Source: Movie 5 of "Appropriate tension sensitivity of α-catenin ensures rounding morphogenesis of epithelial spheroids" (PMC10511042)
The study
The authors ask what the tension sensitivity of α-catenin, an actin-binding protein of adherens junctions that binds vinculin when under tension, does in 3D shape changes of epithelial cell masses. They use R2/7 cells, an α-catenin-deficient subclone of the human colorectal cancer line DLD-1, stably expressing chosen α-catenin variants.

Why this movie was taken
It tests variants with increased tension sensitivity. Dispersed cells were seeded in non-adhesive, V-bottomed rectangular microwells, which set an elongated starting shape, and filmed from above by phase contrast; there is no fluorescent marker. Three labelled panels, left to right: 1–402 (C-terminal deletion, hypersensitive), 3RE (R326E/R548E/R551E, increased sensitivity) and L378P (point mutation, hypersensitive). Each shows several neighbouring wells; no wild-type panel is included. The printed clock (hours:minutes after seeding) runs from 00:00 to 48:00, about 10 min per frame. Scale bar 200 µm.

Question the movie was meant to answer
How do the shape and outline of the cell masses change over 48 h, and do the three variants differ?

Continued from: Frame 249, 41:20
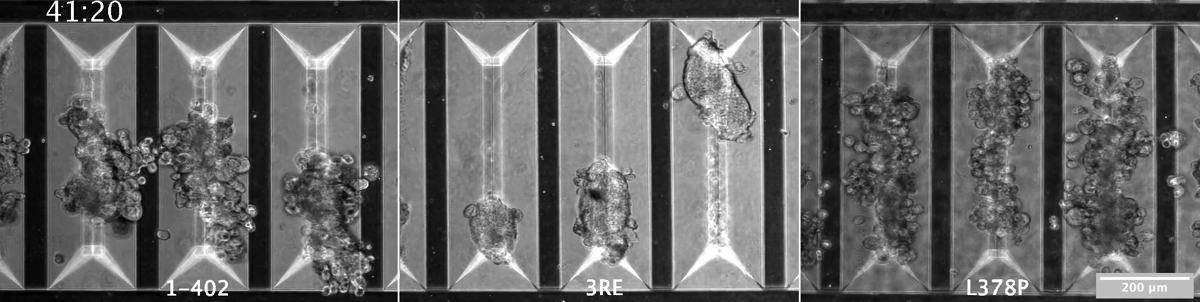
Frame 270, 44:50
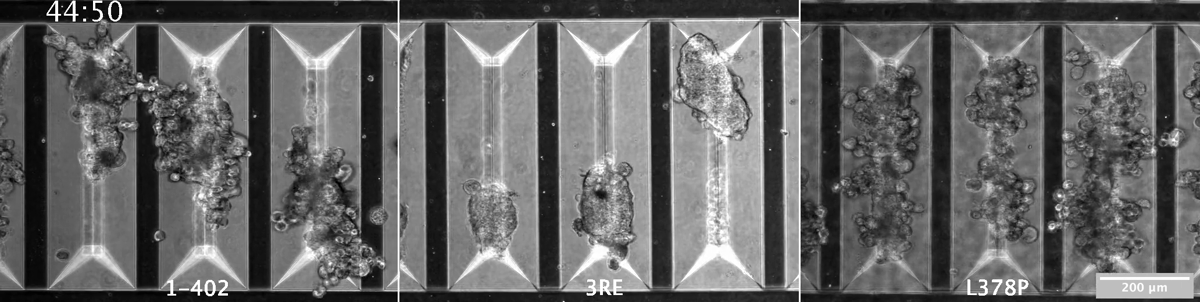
The 1-402 cells keep a connection between the first and middle masses through large movements, so their contacts can persist, probably under load, even though they do not compact the tissue. The linking cluster appears at each sampled time, but it travels along the ridge and changes from a loose bunch to an oblique strand by 43:40, then a short, narrow chain by 44:20. Its round cells probably exchange neighbours as some contacts let go and others form. The first mass reached its well end ahead of the middle one, which shifted the same way after 43:40. That order fits towing through the bridge, although independent movement is possible. The third mass has stretched out a narrow arm again.

The 3RE cells hold their shape: all three masses stay short and coherent, the third still an ovoid despite brief reorientation, with a few marginal knobs.

L378P cells gathered the middle mass into lobes around a thin neck by 42:30, which then partly refilled. Its overall length hardly changed, supporting local rather than mass-wide pulling. By 43:40 the third mass adjoined round cells on its outer ridge, so reaching a ridge is not peculiar to 1–402.

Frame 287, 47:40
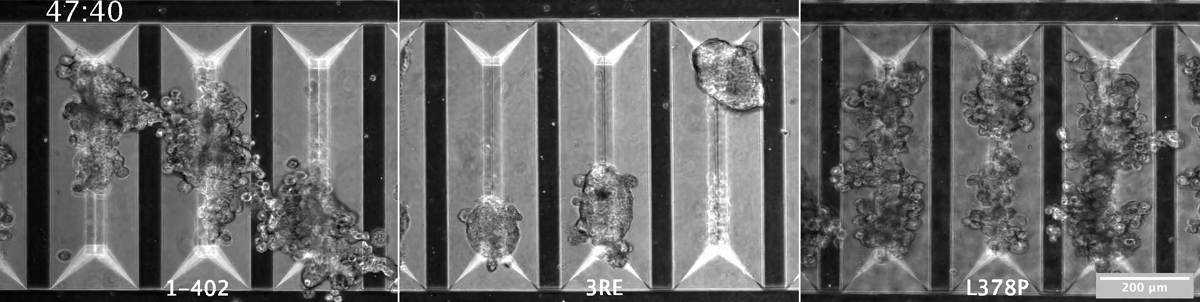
The 1–402 cells hold one ridge contact and begin another, so their adhesion links neighbouring masses while each mass stays uncompacted. The cells between the first and middle masses stayed connected throughout, and their bridge became a broader, still beaded band as the first mass drew back from its well end. The third mass folded its narrow arm into a wide heap by about 46:20, leaving a small cell group alone on the slope by about 46:50, then slumped toward its well end. By 47:10 it had pushed a bead-like lobe toward the middle mass, and by 47:40 these cells covered the ridge and appeared to touch. Folding, more than surface contraction, probably explains its shortening.

In 3RE, the third mass stayed an ovoid until 47:10, then looked shorter and smooth-rimmed at the well end by 47:40. That speed suggests tipping of a coherent body. The others stay short, with marginal knobs.

L378P masses keep their length, and the middle one's neck has thinned again, while the third still reaches round cells on its outer ridge. After nearly 48 hours, the variants differ despite all being tension-hypersensitive, so easier triggering alone probably does not determine shape.

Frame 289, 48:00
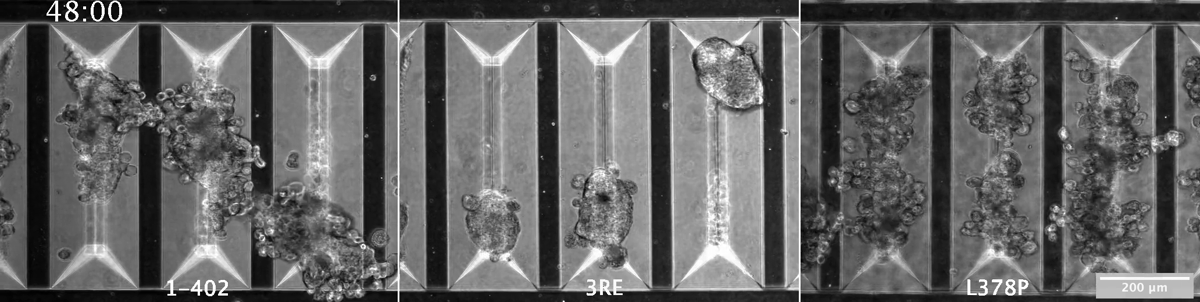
The 1–402 cells lose one cross-ridge contact and apparently make another within twenty minutes, so this second link is far less durable than the bridge between the first and middle masses. By 47:50 the third mass had slumped toward its well end and its cells had withdrawn from the chain to the middle mass; the small cell group left earlier stays alone on the slope. By 48:00 the middle mass's tapered end seems to touch the third at a new place. The bridge to the first mass narrowed but held, its cells still bead-like.

The 3RE masses keep their form and position, the third a smooth-rimmed ovoid. L378P's middle mass has thinned further at its neck, almost into two lobes joined at one side by a few cells, while its ends stay put: cells pull toward local centres rather than shortening the whole.

After 48 h, 3RE cells have compacted most, without forming stable spheres, whereas 1–402 and L378P cells cohere with knobby surfaces. Loss of direct actin binding might explain 1–402, but L378P still has its actin-binding domain, so that loss cannot be the common cause. Both may have lost properly graded tension sensing, a guess that needs junction markers to test.

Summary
Α-catenin links cadherin contacts to actomyosin and, when opened by tension, recruits vinculin. In these non-adhesive wells, the shape of a mass mainly reflects how its cells share adhesion and contractility, with gravity and tumbling adding movement. All variants began as loose bars about 500 µm long and clumped locally by 01:10. 3RE masses withdrew from well ends between about 04:10 and 07:10, and two were about half length by 10:10. Folding contributed early; smoother rims appeared from about 21:20, came and went, and were steadier later. The third mass's near-circle at 35:30 was largely an ovoid seen end-on.

1–402 masses shortened, re-extended and swung bead-like lobes onto the slopes, making and losing contacts across ridges, most clearly from 25:00. L378P masses stayed long and knobby, forming local lobes and transient necks. In both, cells adhered well enough to move together but apparently did not pull the mass into one compact body.

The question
The movie shows clear differences in outline. By 48:00, 3RE masses are short, coherent ovals roughly 165–215 µm long, the third smooth-rimmed and the others with a few knobs. 1–402 masses are irregular, mobile and beaded; L378P masses still span most of their wells, the middle one nearly divided. Frames 14:50, 25:40 and 48:00 show this best; 35:30 exaggerates 3RE rounding. Increased tension sensitivity therefore does not give one common shape. The same study's companion movies supply the missing references: masses with full-length α-catenin (parental DLD-1, or 1–906 in R2/7) are at roughly half length by 07:10 and mostly smooth, compact ovals by 14:50, while R2/7 masses without α-catenin stay long and beaded to 48 h. So 3RE compacts, but more slowly and less smoothly than full-length, and L378P looks much like the loss of α-catenin, although the cause need not be the same. With about three wells per variant, uneven seeding and no junction or tension marker, the movies cannot show why the variants differ.

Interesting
1. 1–402 cells bridge neighbouring wells, sometimes by single-file chains that persist during movement; a 3RE mass did so briefly at 11:20–11:40, and L378P cells reached a ridge late. Contacts may bear load yet fail one by one because tension is poorly shared. Bridging is certain, its mechanism a guess. Laser-cut chains and measure recoil, with E-cadherin, vinculin and actin labelled.

2. L378P masses narrow into lobes without shortening overall (25:40, 42:30, 48:00). In a companion movie with myosin II inhibited, L378P masses shorten to about half by 48 h. Excess or misdirected contractility may therefore hold these masses open, instead of too little tension being passed on. Confidence is moderate, since wells and runs differ. Titrate the inhibitor beside untreated wells and map phosphorylated myosin in 3D.

3. A clear bulge on an L378P mass at 16:10 became a dark sphere, widening from about 70 µm at 17:00 to nearly 90 µm by 23:00, then lost its outline between 30:40 and 32:20. A filling cyst is likely, but a growing cell cluster could look alike. Image it in section with a membrane and a fluid marker.

